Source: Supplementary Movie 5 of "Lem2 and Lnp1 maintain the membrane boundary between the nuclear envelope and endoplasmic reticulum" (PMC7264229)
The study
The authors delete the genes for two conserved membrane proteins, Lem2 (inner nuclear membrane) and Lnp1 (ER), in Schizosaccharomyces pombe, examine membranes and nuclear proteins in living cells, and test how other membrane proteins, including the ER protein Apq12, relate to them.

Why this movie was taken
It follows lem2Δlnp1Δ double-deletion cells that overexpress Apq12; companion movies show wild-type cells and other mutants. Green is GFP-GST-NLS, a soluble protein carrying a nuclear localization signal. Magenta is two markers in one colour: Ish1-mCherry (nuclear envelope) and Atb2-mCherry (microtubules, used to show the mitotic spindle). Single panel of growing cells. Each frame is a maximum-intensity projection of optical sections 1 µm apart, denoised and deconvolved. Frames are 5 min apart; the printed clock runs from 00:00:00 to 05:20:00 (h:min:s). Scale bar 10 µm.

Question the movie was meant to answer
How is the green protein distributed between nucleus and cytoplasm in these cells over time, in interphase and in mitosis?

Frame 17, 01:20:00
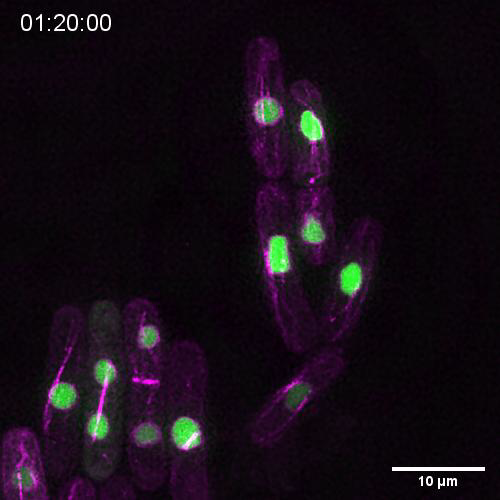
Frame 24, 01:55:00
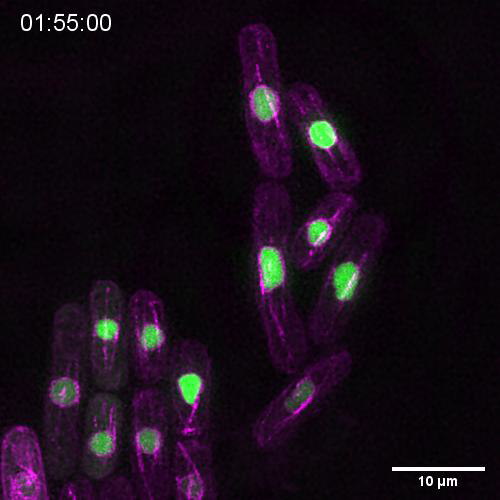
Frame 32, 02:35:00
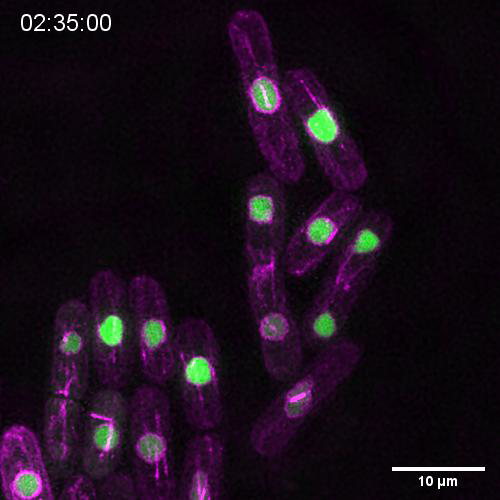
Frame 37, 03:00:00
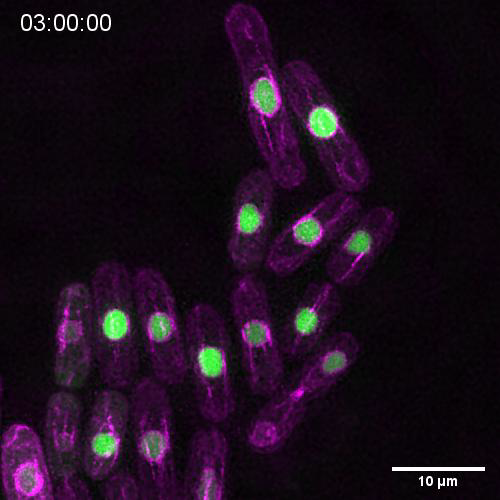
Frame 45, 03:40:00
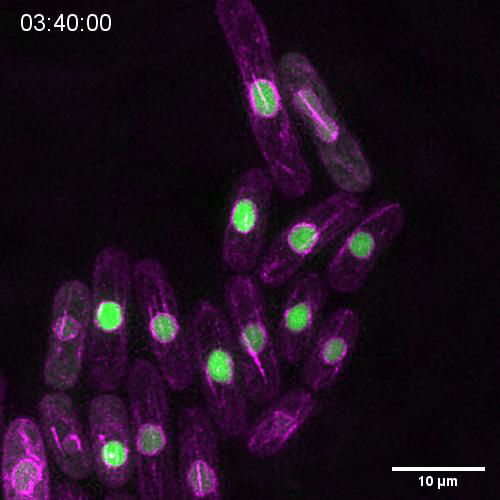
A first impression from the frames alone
Sister nuclei become unequal only after they separate, in repeated independent divisions. Seen: two similarly loaded daughters diverge within 5-10 min, one becoming intensely bright and the other dim (00:50-01:00, 01:30-01:40, 04:35-04:40). In the long upper cell both dim first and only one refills. Known: the fission yeast envelope opens locally at mid-nucleus late in anaphase, and Lem2 helps sealing. Inference: the two sealing sites close independently, and the first nucleus to seal wins the shared pool. The repetition suggests late-anaphase sealing is a step that extra Apq12 does not fully rescue.

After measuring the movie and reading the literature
Sister nuclei refill unequally after leaky yeast mitosis
In a fission yeast mutant whose nuclei leak during division, 9 of 12 followed divisions in one movie left one new nucleus holding at least 1.8 times as much marker protein signal as its sister over the next half hour.

The tests that would show why sisters differ, bleaching each nucleus, marking the sealing machinery and imaging faster than 5 min, cannot be run on this movie. What follows is a confirmed inequality with an inferred cause.

In lem2Δlnp1Δ fission yeast a GFP with a nuclear import signal leaks out at mitosis, and the paper reports that extra Apq12 cures the interphase leak but not the mitotic one. In this movie 9 of 12 divisions leave sisters at least 1.8-fold different over the next half hour; 3 of 12 stay near equal. The reader's stricter version, similar first and unequal later, holds in 7 of 12, one of them at the image edge. Four pairs already differ at the first measured frame, and divergence often starts while the spindle is still long.

In the other movies, at a 1.5-fold cut, the inequality appears in 5 of 6 double-mutant divisions, 2 of 6 in cmp7Δ, 1 of 9 in lem2Δ, and none of 5 wild-type or 6 lnp1Δ divisions. There is one movie per genotype. Clipping can hide small differences in the controls, and control divisions were found by a method that favours pairs with both sisters bright.

What sets the winner? The starting share does not significantly predict it. In 8 of 12 divisions one nucleus falls as the other rises, as expected if protein passes through a shared cytoplasm. In 8 of 9 unequal pairs the loser's cytoplasm later reads near background, suggesting a daughter cell that inherited little GFP rather than one still leaking. Four results oppose a simple race. Four divisions show no seesaw; one seesaw makes the pair more equal. The winner swaps in cell C and in one double-mutant pair. The summed nuclear signal doubles in J and halves in I and C. The paper's own plots include traces that stay at low enrichment for an hour or more. The cytoplasm probe is also a crude single disc. I therefore favour independent recovery of each nucleus's barrier, at about 0.55, with unequal import and random leak bursts open. The mid-nuclear sealing site is unsupported: recent work places a Cmp7-dependent factor at a spindle-pole-body hole in S. pombe.

The paper holds the evidence without comment in what I read. Fig. 2f and Supplementary Fig. 9 each show a bright and a dim sister, with traces not compared as pairs. The nearest other study opened scores import per nucleus in binucleate S. japonicus cells, without a paired time course in the passages read. What remains new is modest: the paired count across genotypes in these movies.

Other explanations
(1) Equal barrier but unequal import capacity (pores, Ran, nuclear size): about 0.2. For: gives a winner, and low-N/C traces persist in the paper's plots. Against: abrupt loss in L (f56-57), A, H; mild form in cmp7Δ. Not excluded, untested.
(2) Random leak bursts hitting one sister: about 0.17. For: winner swaps in C and in double-mutant pair 0 (f10 174/75 is already reversed from f9 146/244), and the paper reports random interphase leaks. Against: most inequality in the Apq12 movie arises within about 10 min of anaphase and persists through the window.
(3) Unequal partition of contents at nuclear fission: about 0.05. For: 4 of 12 are already >=1.5 at the seed frame. Against: G and I converge, H reverses, and start does not significantly predict outcome.
(4) Focus, tracking or display artefact: about 0.03 for the set. Single-frame tracker misses did occur in controls and in L f57.

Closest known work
Nearest opened: PMC7264229 (source; passages and figures): images and unpaired traces already contain the inequality. What is left as new is only the paired count and its comparison across genotypes.
PMC12889549 (opened, passages): S. japonicus cmp7Δ and Vid27 depletion; NLS-GFP scored per nucleus in post-mitotic binucleate cells. Same kind of defect; no paired time course in the passages read.
PMC13169360 (opened, passages): S. pombe; Alx1 at the pole-body-associated mitotic envelope hole, Cmp7-dependent; no sister comparison seen.
PMC11253665 (opened, passages): Bqt4/Lem2 loss leaks the same reporter; no sister comparison seen.
PMC11148042 (abstract only): local midregion envelope breakdown in S. pombe anaphase.
PMC8491657 (abstract only): programmed sister nuclear asymmetry in fly neuroblasts.
Gu 2017, Lee 2020 (both cited) and Dey 2020 (memory) were not opened and could contain the point.

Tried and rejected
Automatic blob linking in the main and double-mutant movies gave too many false tracks; replaced by hand seeds with montages. First control tracker lost fast nuclei and picked up the scale bar; redone, still with single-frame misses. Initial imbalance as predictor: not significant. Conservation of the nuclear sum: not general. Old versus new spindle pole body, hole position, permeability versus import: not testable, no marker or FRAP. Seven literature searches returned no paired-sister report in titles and openings.

